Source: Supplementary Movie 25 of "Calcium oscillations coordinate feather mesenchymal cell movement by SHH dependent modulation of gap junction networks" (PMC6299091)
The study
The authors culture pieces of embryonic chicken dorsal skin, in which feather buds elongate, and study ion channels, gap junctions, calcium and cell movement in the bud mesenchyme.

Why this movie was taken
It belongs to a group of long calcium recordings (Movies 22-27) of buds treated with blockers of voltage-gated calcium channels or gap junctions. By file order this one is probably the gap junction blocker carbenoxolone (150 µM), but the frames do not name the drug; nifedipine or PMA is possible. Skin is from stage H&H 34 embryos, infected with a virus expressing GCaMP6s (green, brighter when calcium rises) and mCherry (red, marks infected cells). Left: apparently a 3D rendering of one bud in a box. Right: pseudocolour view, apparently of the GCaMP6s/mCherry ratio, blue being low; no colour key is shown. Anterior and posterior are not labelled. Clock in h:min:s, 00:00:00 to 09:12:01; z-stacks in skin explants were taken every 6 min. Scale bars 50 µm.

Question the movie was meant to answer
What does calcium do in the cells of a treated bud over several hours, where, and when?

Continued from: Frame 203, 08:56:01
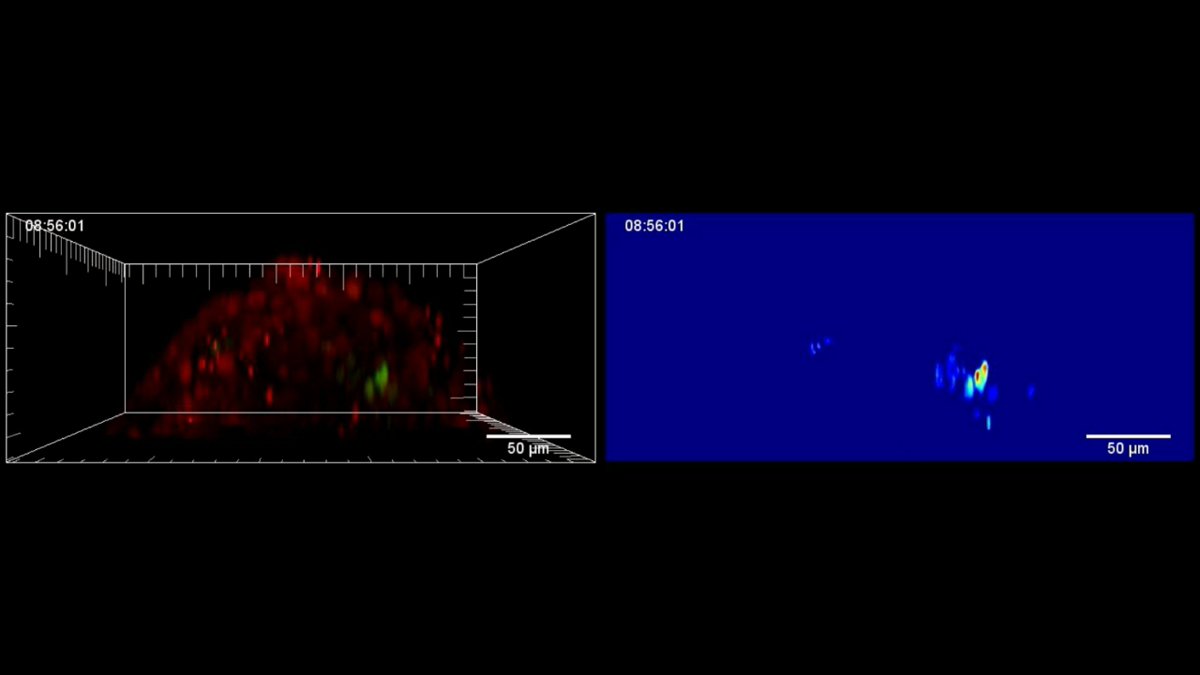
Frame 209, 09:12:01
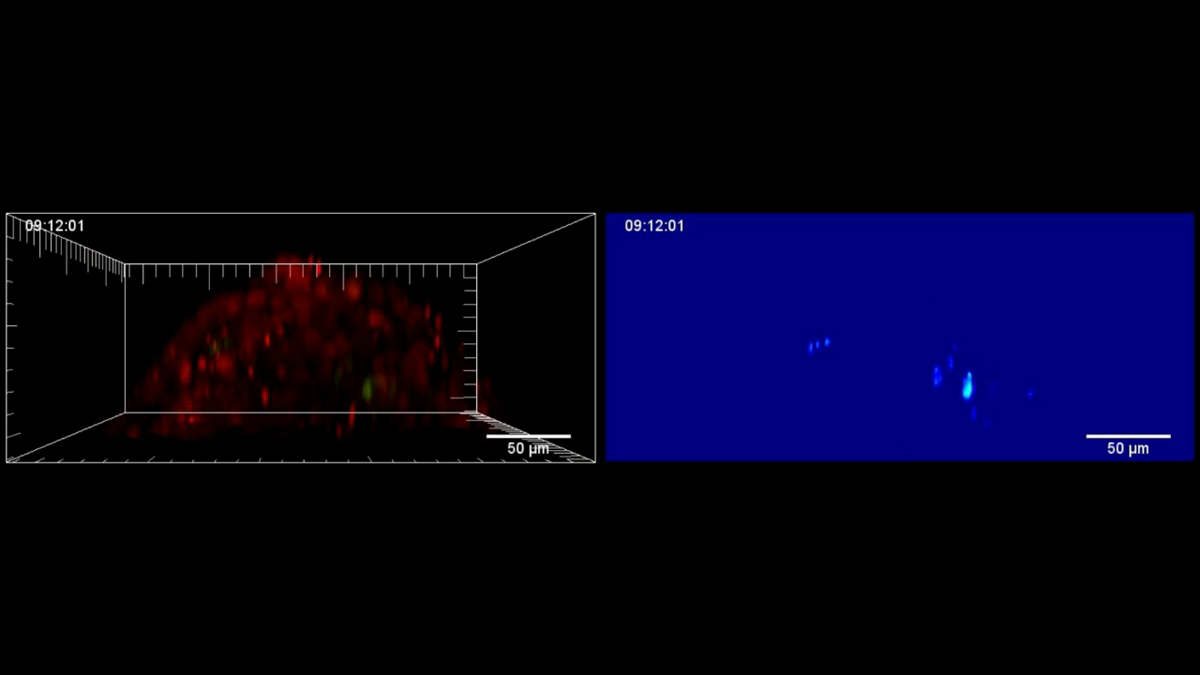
The local calcium burst subsides, leaving the central cell raised. The touching cell that had the recording's highest ratio falls by about half in GCaMP6s by 9 h 04 min and is near baseline by 9 h 12 min, so it can still clear calcium. That makes irreversible damage to it less likely. The central cell has now been high at every displayed time since 5 h 44 min, about 3 h 30 min, with a nearly level signal, which suggests sustained entry or poor clearance, though undersampled spiking remains possible.

The surrounding cells do not recover in step: one on the inner side dims and then partly returns, while the outlying cell brightens briefly and fades. At 9 h 04 min a cell-sized signal also appears near the bud's apex, about 60 µm from the central cell, as strong in GCaMP6s as the earlier burst cell, and is gone 8 minutes later with no visible neighbour recruited. It probably fired independently.

The recording ends with sparse, mostly local activity and no visible elongation. Weak coupling would fit, but the coordinated burst leaves that unproven.

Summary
In a feather bud, dermal mesenchyme beneath the epithelium rearranges as the bud elongates. Calcium entry and gap-junction coupling may coordinate that movement. Here, under a blocker that is probably carbenoxolone, infected cells stay almost calcium-quiet for four hours, apart from faint traces too weak for the ratio, while some marked cells still shift locally. One cell in the lower interior flickers at about 3 h 36 min and 4 h, then rises clearly at 4 h 24 min, with a weaker cell about 25 µm deeper. After renewed silence the same cell rises again at 5 h 44 min and stays high at every displayed time to the end, while neighbours come and go. A second site about 100 µm away, toward the opposite flank, flashes at 6 h and is active again from about 6 h 48 min. A cell touching the persistent one surges at 8 h 48 min, weaker cells around it join by 8 h 56 min, and the surging cell recovers by 9 h 12 min. The apex ends roughly 11 µm higher than it began, but the bud's lower edge rises about 8 µm, so tissue displacement is likelier than elongation.

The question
The movie answers this partly. Calcium in the treated bud is low in most reporter cells, then rises late in a few. The activity lies mainly in one lower-interior patch, with a weaker site about 100 µm away. The frames at 1 h 52 min and 5 h 20 min show quiet; those at 4 h 24 min, 6 h and 7 h 20 min show separate active sites. No wave crosses the bud at this sampling, but the 8 h 48-56 min burst shows that local coordination remains possible. The contrast comes from Movies 19 and 20, which lie outside the blocker group and share this layout, though I could not read their labels. In that bud much of the core rises together from about 40 minutes, partly subsides near 2 h 15 min, then stays high for hours, filling up to 17% of the side view against about 1% here. If it is untreated, the blocker removes tissue-wide calcium activity. Movie 22, from the same blocker group but with a different bud and clock, is just as sparse, so the pattern is not specific to one drug. With one bud each, and 8-minute steps that hide fast waves, lost coupling is not proven; carbenoxolone also suppresses IP3-evoked calcium release and depolarises mitochondria in endothelium [PMC9328419].

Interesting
First, clear activity begins hours into the recording, after small flickers in one cell about 24 minutes apart. Developmental timing, drug decline or culture stress could explain the delay. Mean mCherry falls by about a quarter over the recording, which lifts the ratio slightly, but GCaMP6s itself rises several-fold in the active cells. The delay is clear, its cause unknown; vehicle-treated buds, drug washout and refreshed drug would help separate the causes.

Second, one cell oscillates weakly, then stays high for about 3 h 30 min beside neighbours that recover. It might be an injured cell or a signalling source, perhaps releasing ATP that triggers the burst. The persistence is fairly certain, the source role speculative: the burst peaked in the touching cell while the persistent cell barely changed. Second-scale imaging, a death dye, apyrase and laser ablation of that cell would test it.

Third, the weaker signals toward the opposite flank began as a small body beside the chain of mCherry-marked fragments and later form tiny points on either side of it, three in a row at 9 h 12 min. They could be calcium in fine processes or in fragments of a dying cell. The overlap with the chain is close but my confidence in either reading is low; a membrane label, a caspase reporter and higher resolution would distinguish these.

